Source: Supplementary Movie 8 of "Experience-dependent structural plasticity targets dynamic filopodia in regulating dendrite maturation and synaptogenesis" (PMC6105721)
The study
The authors film dendrites of ventral lateral neurons (LNvs), which receive input from the photoreceptors in the Drosophila larval visual circuit, and test how development, light experience and genes relate to dendrite branch movement.

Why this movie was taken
It is the constant-darkness (DD) case in a comparison of rearing light conditions; the others are 12 h light:12 h dark and constant light. One LNv is labelled with membrane-tagged CD8:GFP, shown in red (hs-flp; pdf-Gal4; UAS-FRT-CD2-stop-FRT-CD8:GFP), in a brain explant from a larva 120 h after egg laying. Two-photon stacks are shown as maximum intensity projections. White spots mark tracked branch tips; thin lines are their tracks, coloured by time (blue early, red late), with whole tracks already drawn in the first frame. Single panel; ten images, 1 min apart, played twice. The printed clock runs 0:00:00 to 0:00:09, its last digits counting minutes. Scale bar 5 µm.

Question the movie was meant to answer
In a larva reared in constant darkness, which dendrite tips extend, retract, appear or stay still over about 10 min, and how far do they move?

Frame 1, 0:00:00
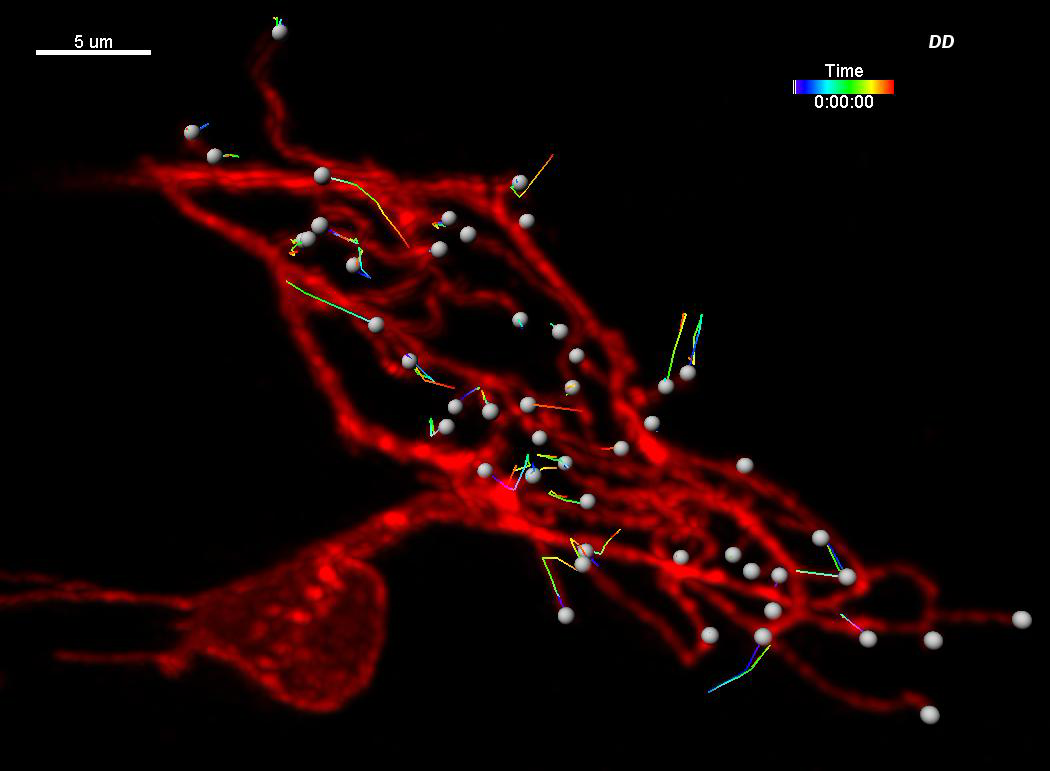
The cell is a single ventral lateral neuron (LNv), a clock neuron that also serves as a target of the larval photoreceptors. Its cell body sends out one stout neurite, which opens into an elongated arbor of thick branches carrying fine terminal twigs. CD8:GFP marks its membranes, including bright puncta in the soma that are probably secretory or endosomal compartments. A process fading out of the arbor on the soma side may be the axon, but one image cannot prove it.

In the intact larva, photoreceptor axons synapse on these dendrites, and earlier work found that LNv arbors grow larger in darkness and smaller in constant light. Terminal twigs generally extend by actin assembly and withdraw when it collapses, while microtubules stabilise the thicker branches. The movie asks how much of this motility remains at 120 h, late in larval life, after rearing without light.

At this starting point the arbor is already elaborate, its main branches continuous. The pre-drawn tracks forecast uneven behaviour: many tips, including several at the far end, have little or no track, whereas a few will travel roughly 3–5 µm, some doubling back. No movement has yet been seen, and projection hides motion in depth.

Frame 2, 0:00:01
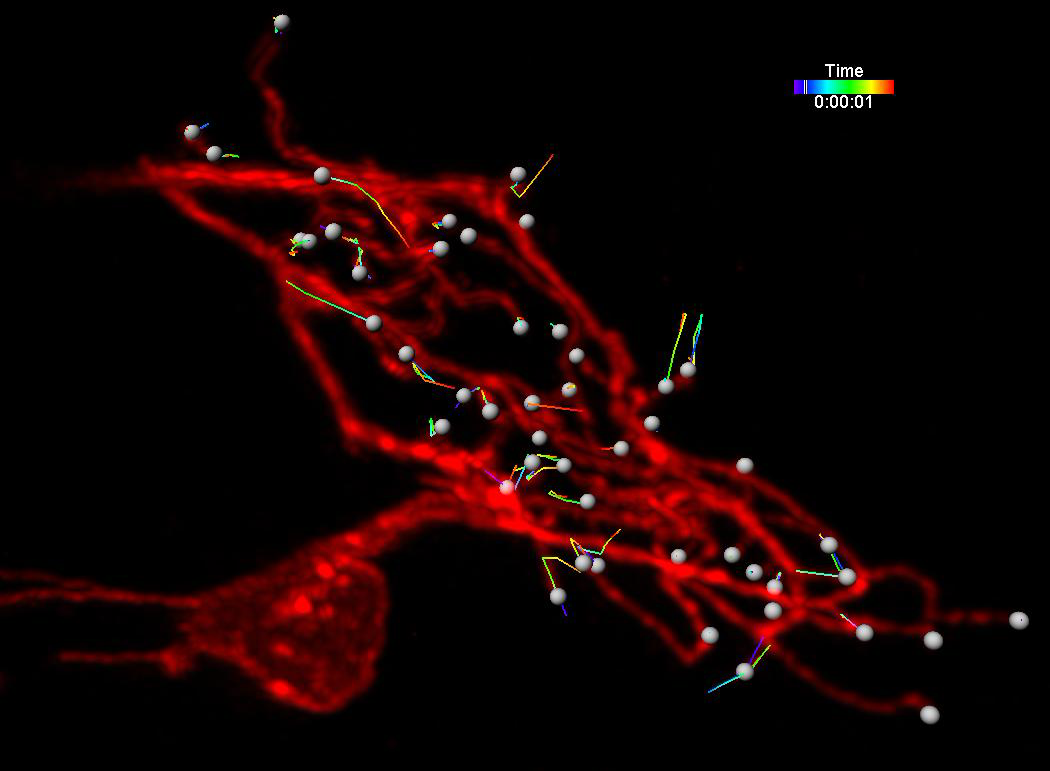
The arbor is remodelling at a minority of its terminal twigs while its framework holds still. In this first minute, the largest advance is a twig on the soma-facing side of the distal arbor, whose tip moves about 1.7 µm away from its branch. A twig below the main branching point does the opposite, its tip withdrawing about 0.9 µm toward its parent. The long twig at the opposite end of the arbor gains roughly 0.5 µm, close to the limit of what this interval can resolve. One tip over the branching point shifts about 1.2 µm, but overlapping branches hide whether it grew or shrank.

Simultaneous growth and withdrawal suggest local control, probably by actin assembly and disassembly in each twig, rather than whole-arbor growth or sample drift. The outermost distal tips barely move, and thick branches keep their course, consistent with microtubule support. Soma puncta also rearrange, probably moving membrane compartments, although individual puncta cannot be matched at one-minute sampling.

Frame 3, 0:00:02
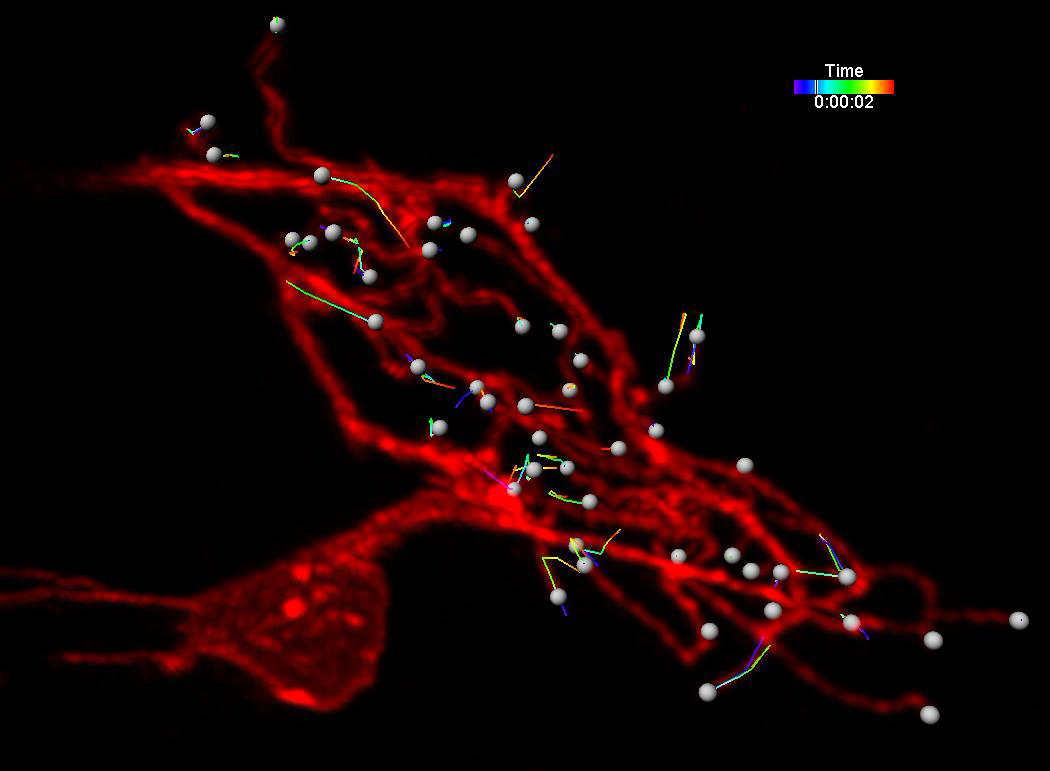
The LNv is still exploring with a few twigs, and each twig keeps its own timing. The soma-facing twig of the distal arbor extends again, by about 2 µm, so it has gained about 3.5 µm in two minutes. That is sustained growth rather than jitter, probably driven by actin polymerisation in a thin, filopodium-like process. Its membrane is now faint but continuous from the parent branch to the tip, so the growth is real and not only a shift of the tracked spot.

A second thread grows inside the loop at the distal bend, its tip advancing about 1.6 µm as CD8:GFP fills the gap it crosses. On the arbor's opposite flank, another twig starts to advance, its tip moving about 1.5 µm away from the thick branch with thin membrane behind it. Below the main branching point, one tip shifts about 1.3 µm toward its parent, consistent with withdrawal, while the neighbour that withdrew earlier has paused. The long twig at the other end stalls.

The outermost distal tips and main branches remain fixed, which argues against tissue drift and again favours local control in each twig.

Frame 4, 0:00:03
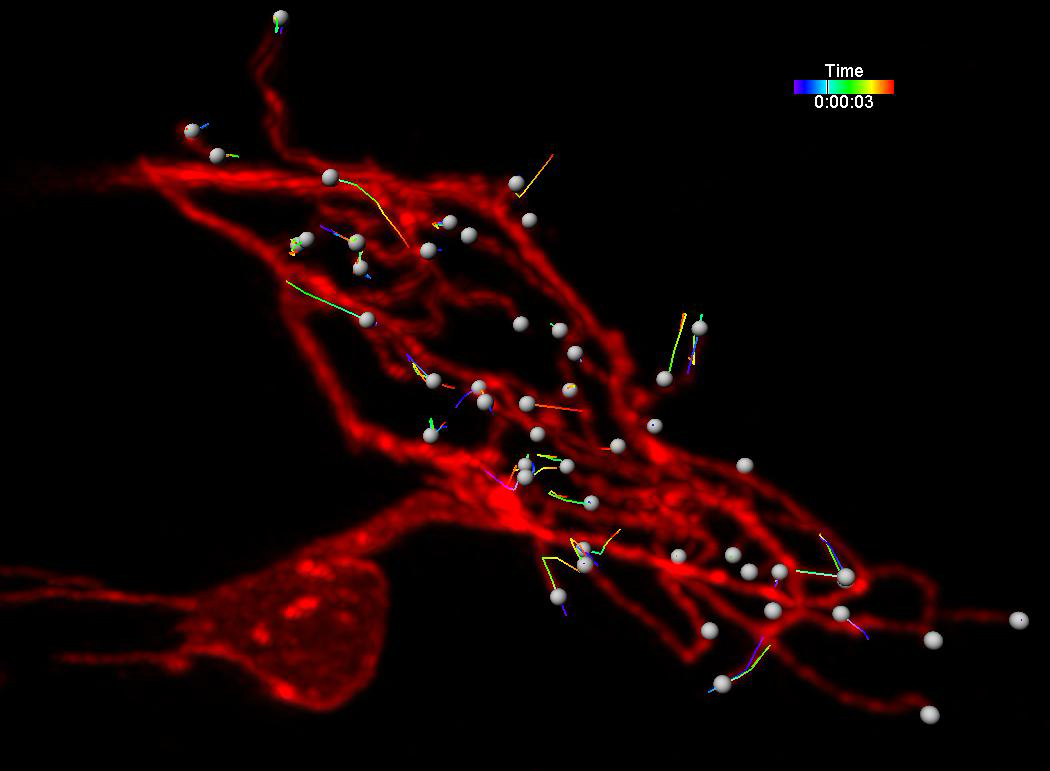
The LNv now reverses its most active explorer: the soma-facing twig of the distal arbor, which had gained over 3.5 µm, pulls back about 0.8 µm toward its parent. Growth without lasting stabilisation fits a sampling process. Probably actin assembly at the tip has fallen behind disassembly or rearward flow, perhaps because no stabilising contact formed, although neither actin nor synapses are labelled.

Other twigs withdraw too: a distal one continues toward its branch by about 0.7 µm, and a short twig near the long terminal twig loses roughly 0.8 µm. The opposite-flank twig still advances, but by only about 0.4 µm, so its growth has slowed.

Within the arbor's central loop, two tips shift about 1 µm, but crossing branches hide whether they grew or shrank. The framework and outermost distal tips hold still, so these changes are again confined to individual twigs.

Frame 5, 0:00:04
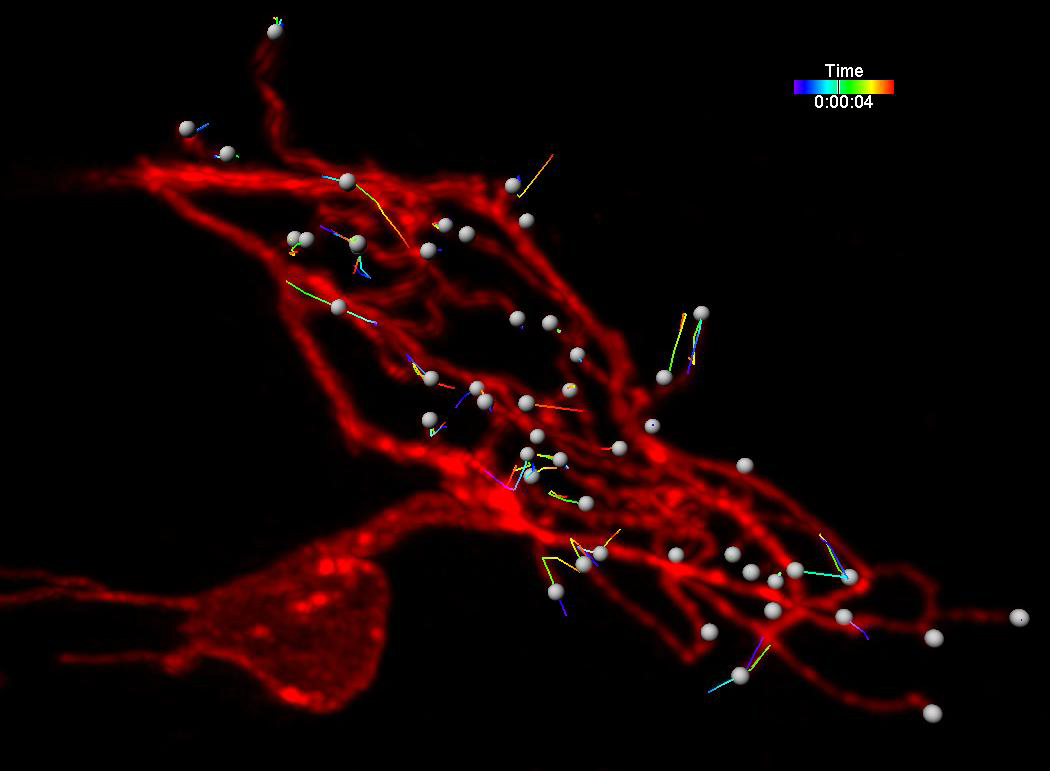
The LNv loses a whole thread in one minute: the fine process that had bridged the loop at the distal bend collapses back to the inner branch, its tip travelling about 2.3 µm. Its membrane was visible across the gap until a minute ago and is now gone, so this is a true withdrawal and the fastest change so far. A second thread in the same loop stays in place, so the loss is specific to one process, probably through detachment of its tip or abrupt actin disassembly, neither of which is labelled.

Other twigs change more slowly. The soma-facing distal twig withdraws another 0.9 µm or so, giving up nearly half of its earlier gain. This second consecutive loss makes its reversal more than jitter. The opposite-flank twig adds about 0.6 µm and is still moving away from its branch. The long terminal twig, stalled until now, shortens by roughly 0.7 µm. Inside the central loop, a short twig near the soma-side branch appears to lengthen by a similar amount.

A tip shifts about 1.4 µm along an inner branch, but overlapping membrane leaves its direction of growth uncertain. The outermost distal tips and framework again hold still, so growth and loss remain local to individual twigs.

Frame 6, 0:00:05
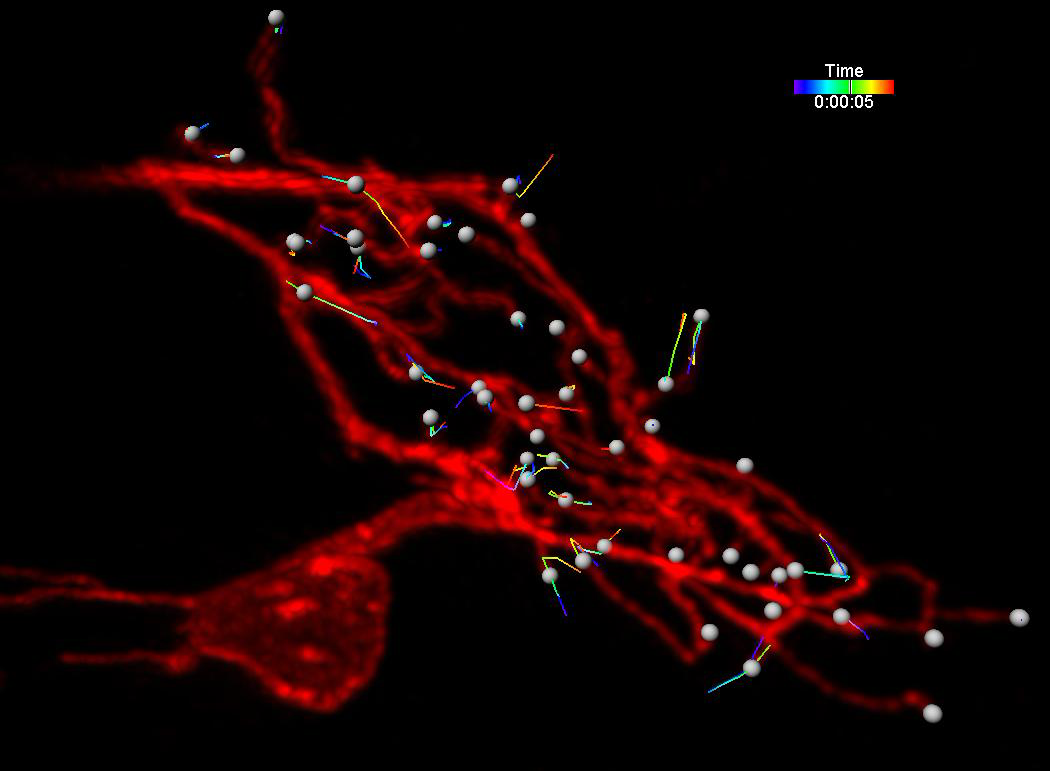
Withdrawal now outweighs growth among the LNv's active twigs, and the opposite-flank explorer has stalled after three minutes of advance, its tip shifting less than 0.2 µm. The soma-facing distal twig retracts for a third minute, by about 0.6 µm, so it has lost well over half of what it gained. Growth took about two minutes but the loss is slower and stepwise, which suggests gradual actin disassembly rather than sudden collapse. Below the main branching point, the twig that had paused withdraws again by roughly 0.8 µm.

The long terminal twig regains the 0.7 µm or so it just lost, so over these two minutes it has only fluctuated.

Inside the arbor, the largest shift continues one tip's run along the inner branch by about 1.6 µm. Its persistence suggests directed movement, but overlap still hides whether the twig is growing or shrinking. The outermost distal tips remain still, and the framework keeps its shape.

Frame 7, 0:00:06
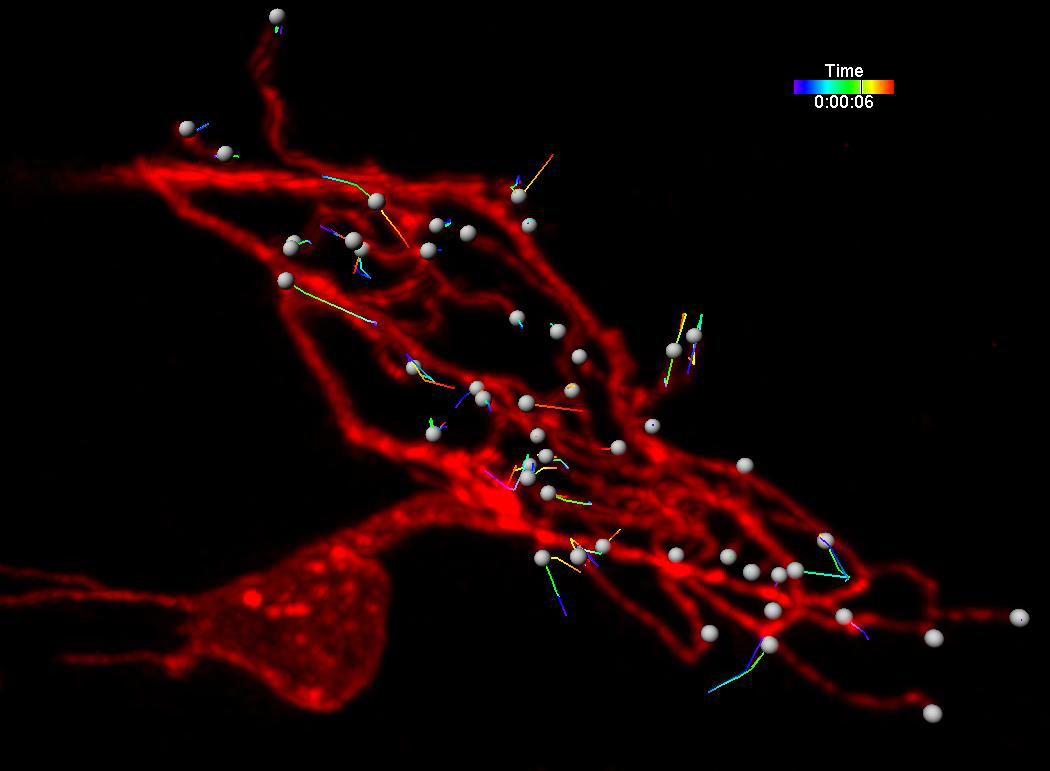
The LNv sends out a new filament on its outer flank while older twigs disappear. The filament rises about 1.5 µm from the short stem that also carries the stalled flank explorer, at a place where no membrane stood out from the stem a minute ago. The explorer itself turns back by roughly 1 µm. Because both threads are present at once and behave oppositely, control probably acts within each filament rather than across the arbor, although their shared stem could link them.

The soma-facing distal twig withdraws by about 1.3 µm, its largest retraction yet. Its tip now sits on the parent branch within about 0.5 µm of where it began, and no separate stub is visible. The loss has sped up, so a steady, gradual disassembly no longer fits, and actin disassembly or rearward flow is probably gaining on assembly. Below the main branching point, another twig loses its last 0.8 µm and its membrane is gone, so the branch appears to be eliminated at this resolution. The remaining thread inside the distal bend also withdraws by about 1.5 µm and vanishes from its gap.

Inside the central loop, the inner-branch tip continues its run by about 1 µm, its direction of growth still unclear. The outermost distal tips and framework hold still.

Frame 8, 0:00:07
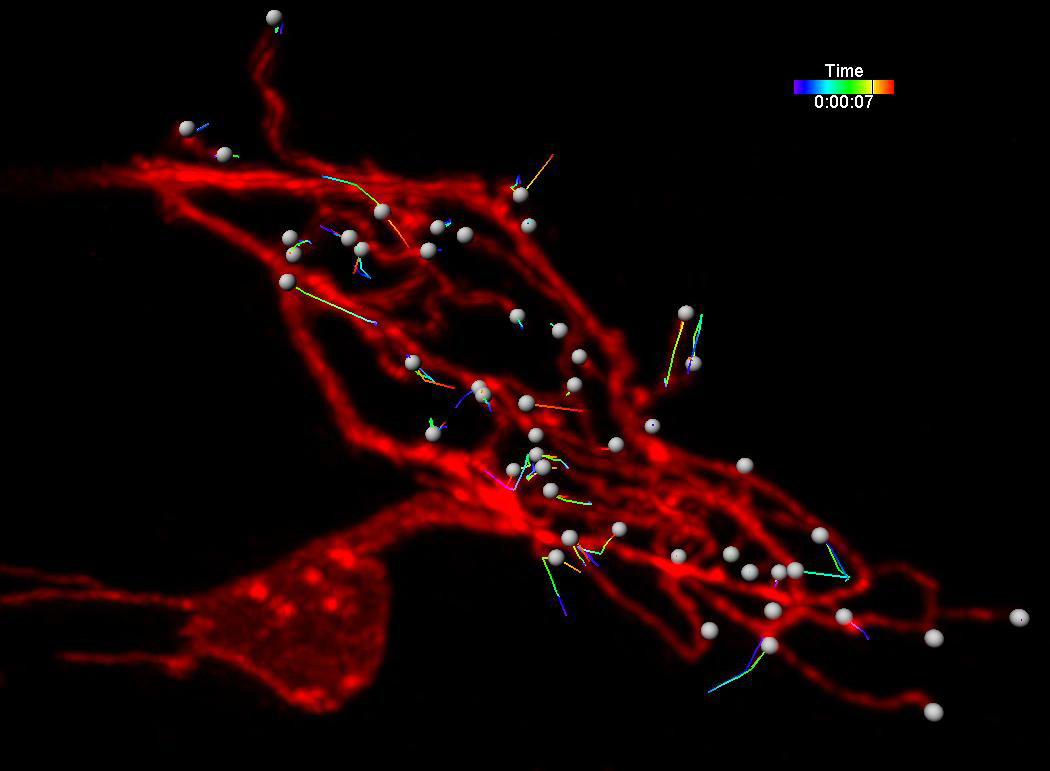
The LNv again moves the two flank filaments in opposite directions, and they have swapped roles. The newer one extends a further 1.7 µm or so, gaining over 3 µm in two minutes with membrane visible along its whole length, while its neighbour withdraws about 1.3 µm to near its starting length. Resources passing from one filament to the other through their shared stem is possible, but independent actin turnover in each, with assembly winning in one and disassembly in the other, explains it as well.

The soma-facing distal twig stops moving once its tip is back on the parent branch. No stub stands out from that branch, so the twig is either fully withdrawn or too short to resolve. Below the main branching point, one tip shifts about 0.9 µm toward the parent branch, consistent with withdrawal. The tracked tip of the eliminated twig moves about 0.6 µm along the parent, with no twig membrane to show what it marks.

The inner-branch tip halts after running about 4 µm to a junction of thick branches. The membrane along its path did not empty as it passed, so withdrawal into that junction is not supported and its direction stays unresolved. The outermost distal tips and framework still hold.

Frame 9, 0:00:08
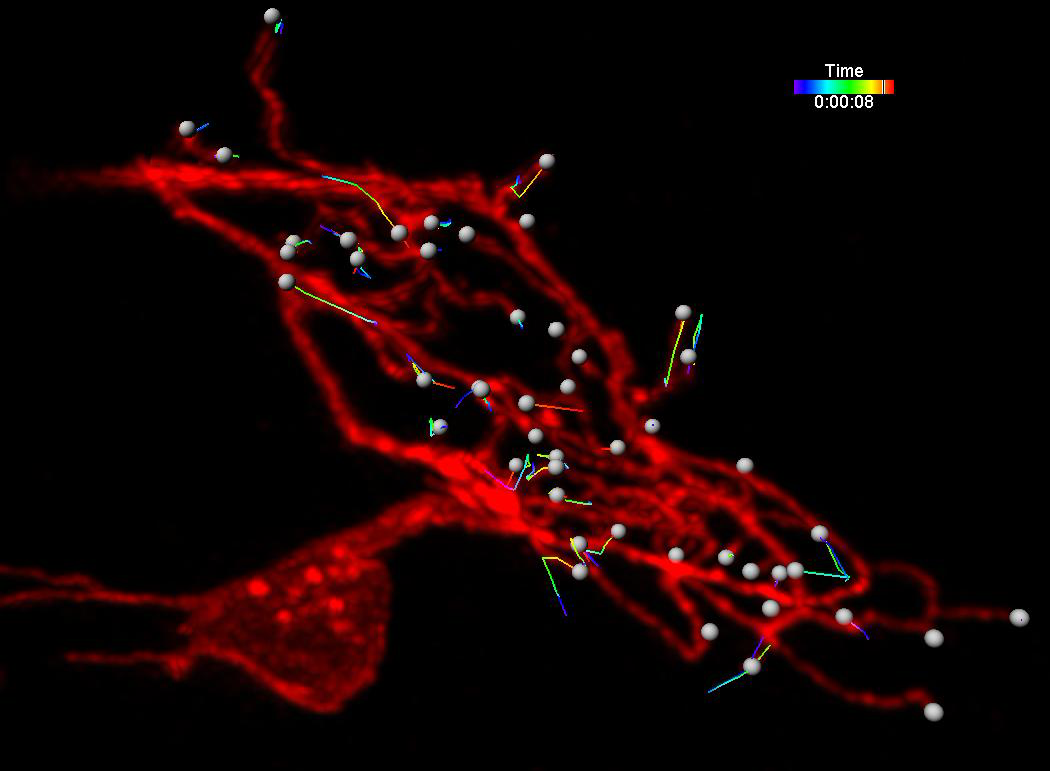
The LNv grows again at a site it had just abandoned and opens another: the soma-facing distal twig, withdrawn onto its parent branch a minute ago, pushes out by about 1.2 µm along its former path. No stub was visible in between, so either the site kept local cues or actin-assembly machinery that restart growth, or the surrounding tissue guides new growth along the old route.

A fresh filament also grows from the bend of the thick branch on the outer flank. Its tracked tip had only wavered at the branch surface, and no membrane lay along this path before, yet it now stands out by roughly 2 µm with clear membrane behind it. Growth of that size within a minute fits rapid actin assembly, though actin is not labelled. Meanwhile the longer flank filament stalls after its 3 µm advance, so activity shifts among twigs without a common trigger.

Below the main branching point, one tip moves about 1.2 µm sideways along the arbor, but no twig membrane is visible where its twig used to be, so the shift cannot be read as growth or loss. Inside the central loop, a tip that has been travelling along an upper inner branch moves about 1.2 µm further, and the membrane it leaves behind fades, which favours withdrawal. The outermost distal tips and framework hold.

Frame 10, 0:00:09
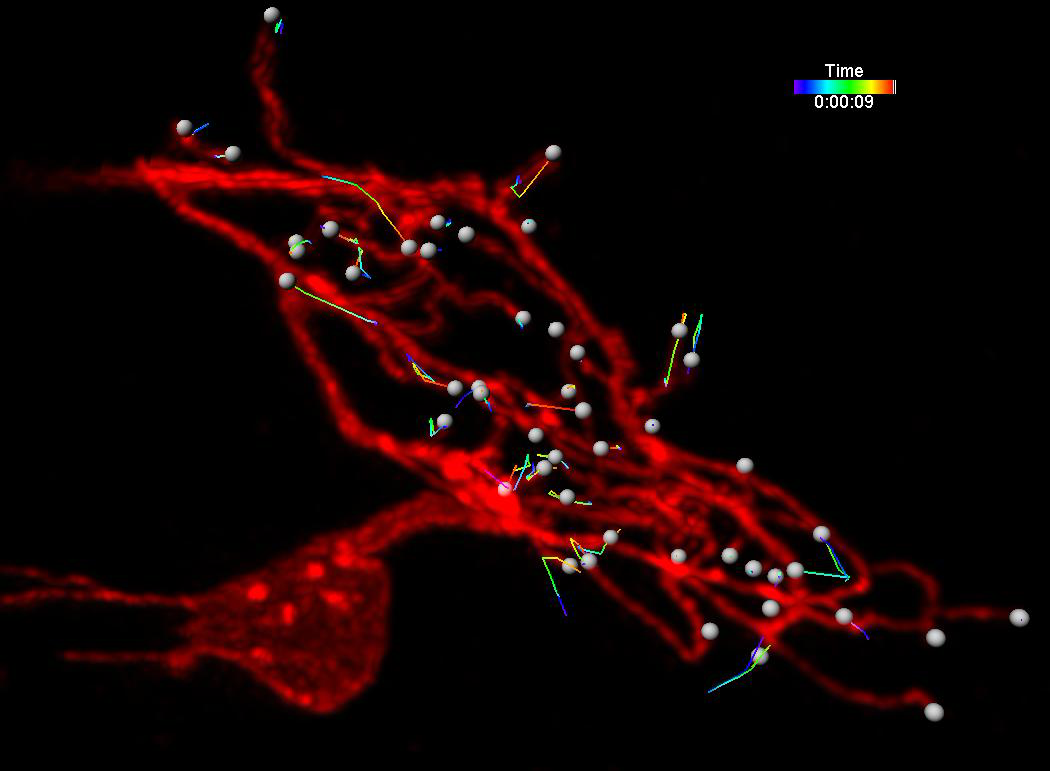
The LNv ends the sequence still exploring, with activity again shifting between twigs. The soma-facing distal twig gives back about 0.6 µm, half of its regrowth, so its second attempt was brief and stayed short of its first reach. On the outer flank, the filament that had stalled now retracts about 0.8 µm, while the one at the thick-branch bend adds roughly 0.5 µm, more slowly than before.

Inside the arbor, a tip that had been almost still throughout shifts about 2.5 µm along an inner branch. Quiet twigs may therefore be able to switch on suddenly, though overlap leaves growth, collapse or a tracking jump possible. Another tip moves about 1.2 µm onto the main branching point, probably withdrawing.

The outermost distal tips and framework have held for nine minutes. At 120 h after egg laying, this dark-reared LNv thus keeps motile twigs on a stable scaffold; whether darkness promotes that motility needs the other light conditions.

